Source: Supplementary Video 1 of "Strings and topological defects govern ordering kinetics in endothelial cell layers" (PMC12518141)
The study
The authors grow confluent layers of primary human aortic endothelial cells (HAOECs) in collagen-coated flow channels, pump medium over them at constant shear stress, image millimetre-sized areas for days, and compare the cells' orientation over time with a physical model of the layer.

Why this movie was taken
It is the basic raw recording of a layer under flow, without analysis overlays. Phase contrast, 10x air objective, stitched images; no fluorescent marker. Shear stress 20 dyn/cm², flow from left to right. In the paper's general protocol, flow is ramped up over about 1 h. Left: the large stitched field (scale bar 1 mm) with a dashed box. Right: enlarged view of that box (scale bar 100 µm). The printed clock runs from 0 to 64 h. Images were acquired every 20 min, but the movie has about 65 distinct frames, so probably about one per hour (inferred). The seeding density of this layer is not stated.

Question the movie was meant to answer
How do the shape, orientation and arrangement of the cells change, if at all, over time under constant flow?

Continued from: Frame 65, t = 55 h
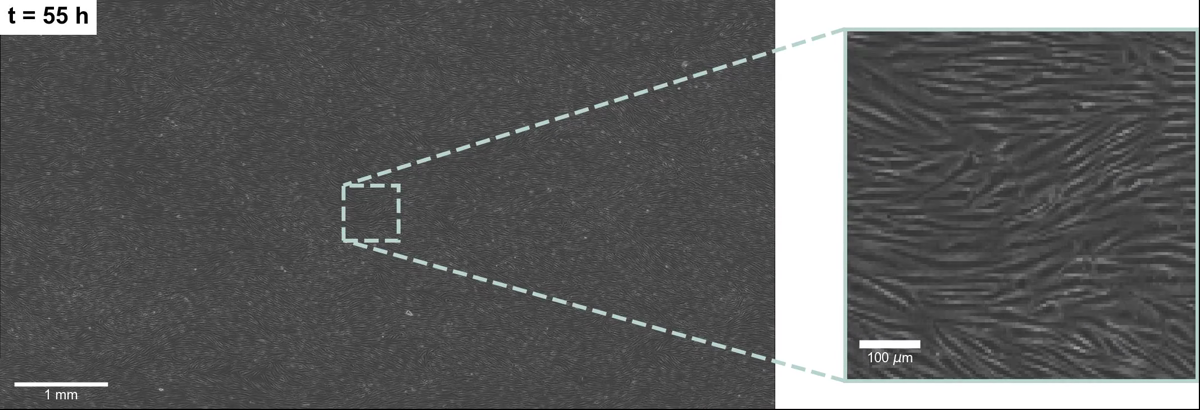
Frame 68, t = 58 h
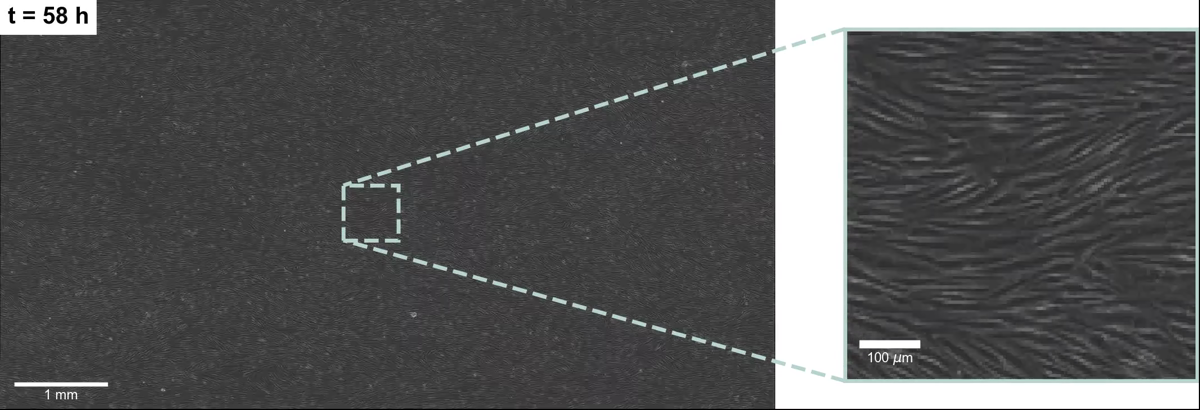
The cells are now smoothing the remaining mismatch into gentle bends, so neighbours agree better even where they do not follow the flow. At the upstream seam, short, crossing cells persist through 56 h. By 57–58 h they give way to a curved bundle of parallel spindles that joins the oblique band across the middle. This local repair tilts some cells away from the flow axis: neighbour contact probably favours continuity with the band, while shear favours flattening it. The band itself holds its tilt for all three hours, perhaps because turning it would require many joined cells to rebuild adhesions together.

Flattening toward flow continues more slowly near the lower edge, where the steep bundle beside the upstream corner becomes shallower and the oblique rows in that corner relax slightly. Below the old downstream core, a small knot of crossing spindles survives, but it is only a few cells wide and the rows around it pass by without a lasting defect. No clear gap opens.

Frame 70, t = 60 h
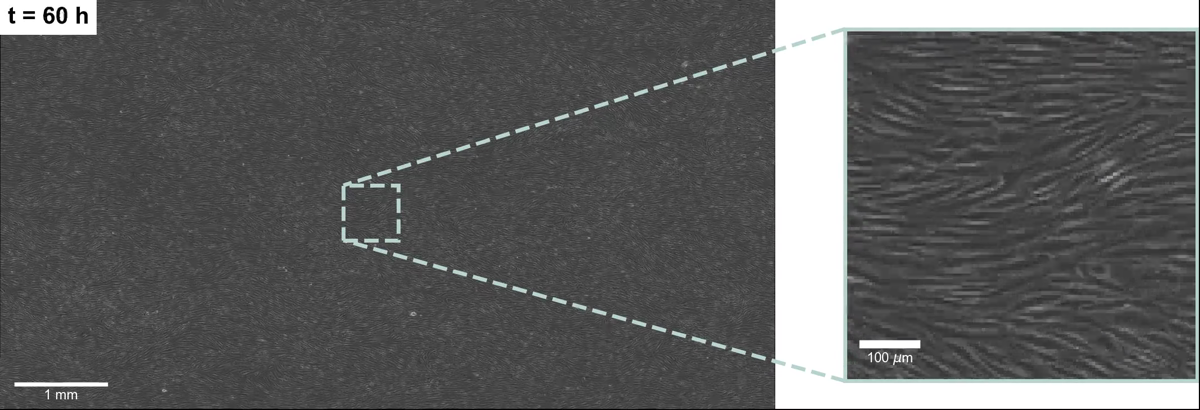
The layer continues its slow flattening toward flow, mainly on the upstream side. Near the lower upstream edge, the downstream-slanting bundle at 58 h shortens and by 60 h largely gives way to rows closer to the flow axis; oblique cells persist in the corner below. Because the rows above it were already flow-aligned, these cells probably now get the same cue from shear and from neighbours. The curved bundle at the old seam also becomes somewhat shallower, and slim spindles occupy more of the smooth grey area above it, so the repair seen at 58 h is holding.

The oblique band across the middle barely turns. Brighter cells within it at 60 h may be thicker or more crowded, though overall contrast also changed. Below the old downstream core, the crossing spindles become a small swirl with oval or looped outlines, persisting through 59–60 h. Mismatch there is changing form rather than disappearing, perhaps because cells lose elongation where directions conflict. No clear gap opens.

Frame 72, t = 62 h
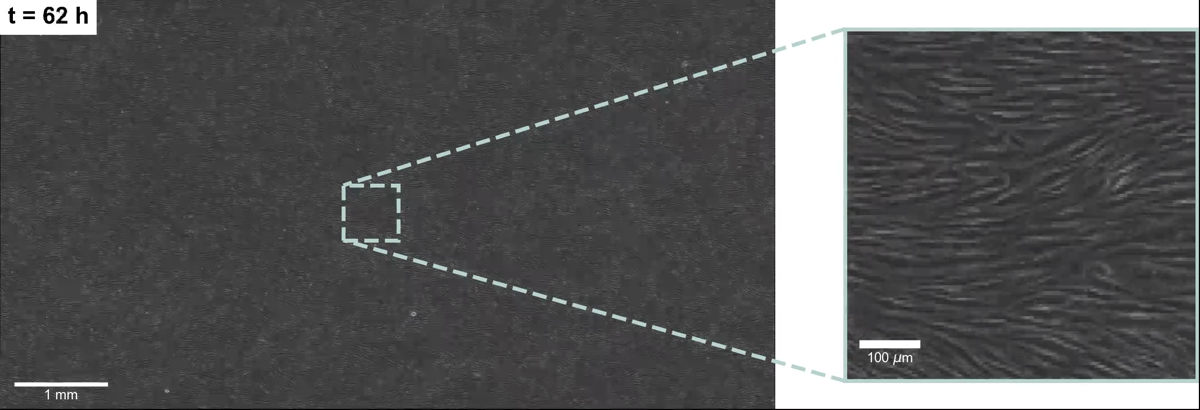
The layer holds its alignment almost unchanged, with about four-fifths of it within 20° of flow, and the remaining mismatch stays local. Near the lower upstream edge, the rows that flattened by 60 h keep their near-flow direction for two more hours. In the upper upstream part, the downstream-slanting bundle becomes shallower and less distinct by 62 h, so slow flattening probably continues where neighbours already lie near the flow axis.

The oblique band does not follow. It keeps an average tilt of nearly 20°, and a small group of short, crossing cells appears above its upstream end by 62 h. Neighbours that stay parallel within the band probably resist the shear cue, concentrating the bend at its edges. Softer contrast and compression make single outlines there uncertain.

Below the old downstream core, the swirl persists as looped cells beside curved rows. Its survival for at least three hours suggests that a compact mismatch can outlast alignment around it. No clear gap opens.

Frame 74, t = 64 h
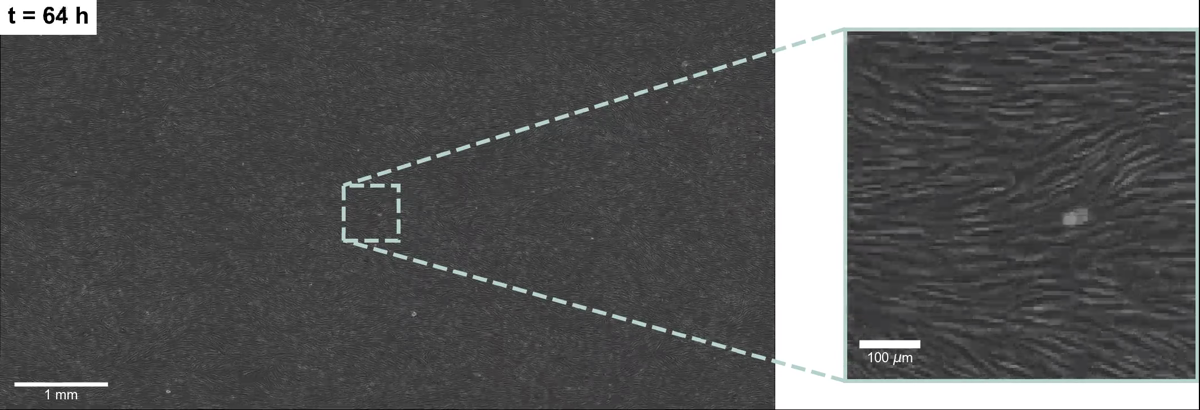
The layer ends the movie mostly aligned with flow, and its last mismatches are still being smoothed or held by neighbours. The short, crossing cells above the oblique band at 62 h give way by 63–64 h to rows near the flow axis, so that disorder was brief. The band keeps its tilt, its spindles more evenly parallel by 64 h, while a hooked outline persists at its upstream end, where flow-aligned rows meet it. Below the old downstream core, the swirl's loops become harder to recognise, although curved cells remain.

A bright, compact pair appears below the band at 64 h, each body roughly 20 µm across. It could be two daughters just after division, but with no later frame, loose cells or debris remain possible. No clear gap opens.

Over 64 h in this region, cells elongated and partly aligned within hours, lost that alignment between about 13 and 26 h, and took until about the third day to align more fully than before. That fits shear as a steady bias working through neighbour contacts; this one region cannot prove it.

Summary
The aortic endothelium is a sheet of joined, adherent cells. Each cell probably sets its axis from two cues: the shear stress on it and the directions of its neighbours, read through junctions, actin and matrix adhesions. At 0 h the cells were round, oval or short spindles in small patches, with a weak overall lean toward flow. Within 2–6 h most became slim spindles and the lean strengthened at the same time, levelling off at 7–8 h. From about 13 h this region lost it: a comet-like and a trefoil-like defect had opened beside a steep patch at 10–12 h, cells shortened by 20–21 h, and by 26–29 h no direction dominated. They partly lengthened by 29 h and by 37 h formed long, curved rows around the mismatch. The layer then turned back toward flow; the old downstream defects cancelled at about 45–46 h and none remained recognisable from 53 h. By 55 h most rows lay near the flow axis, and by 64 h the remaining bends were gentle, apart from one oblique band. No clear gap opened, so cell–cell contact was apparently maintained throughout.

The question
In the enlarged region, the cells do change. Their bodies go from about 2 to 3 times longer than wide within 6 h, gather into parallel bundles and curved domains (37 h), and end mostly along the flow (55 and 64 h). Alignment is not one slow rise: it comes partly within hours, is lost between about 13 and 26 h, and returns more strongly over the next day and a half. For the whole layer, single cells are too small to read in the large field, but the authors' orientation map of the same layer (their Video 2) shows the same sequence in milder form: defects fall steeply in the first 10 h, rise again to a maximum around 22 h, then nearly vanish by about 55 h, while most of the layer stays within 45° of flow. The near-complete loss of direction was therefore local to regions like this one. The movie cannot show that flow causes the change, because there is no static control; crowding or time in culture could contribute. Hourly sampling cannot separate turning in place from migration, and the authors' velocity map shows groups of cells moving several µm per hour, both up- and downstream.

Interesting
First, cells shortened before taking new axes: bodies fell from about 3.5 times longer than wide at 10–11 h to 2.2 at 20 h, then recovered gradually. Short cells also marked the revised arch at 45 h. They may partly dismantle aligned actin before rebuilding it. In umbilical vein layers, a forced switch between parallel and crosswise alignment also passes through a rounder, disordered state, there with gaps (PMC9165505); no clear gap is seen here. I am moderately confident of the sequence, less of the mechanism, since focus changes and migration could contribute. Tracking sparsely labelled cells with live actin and junction markers would test it.

Second, the defects tracked the layer's fate: a pair opened before alignment was lost, comet and trefoil mismatches persisted for more than a day, and the turn back to flow went with their cancelling. Domains of opposite tilt may have to remove defects in pairs before shear can win. Bright, rounded cells also recurred some 100 µm from the comet core from 32 h and close to it by 45 h; with one site, a link to defect compression is a weak guess. Mapping defects against mitosis and death reporters, with traction measurements, would test both.

Third, the oblique band kept a tilt of about 20° from 55 to 64 h among flow-aligned rows. Neighbour contact may locally outweigh shear. The persistence is clear; the cause is a guess. Weakening VE-cadherin junctions mildly, or stepping up shear, and measuring how fast such bands turn would test it.

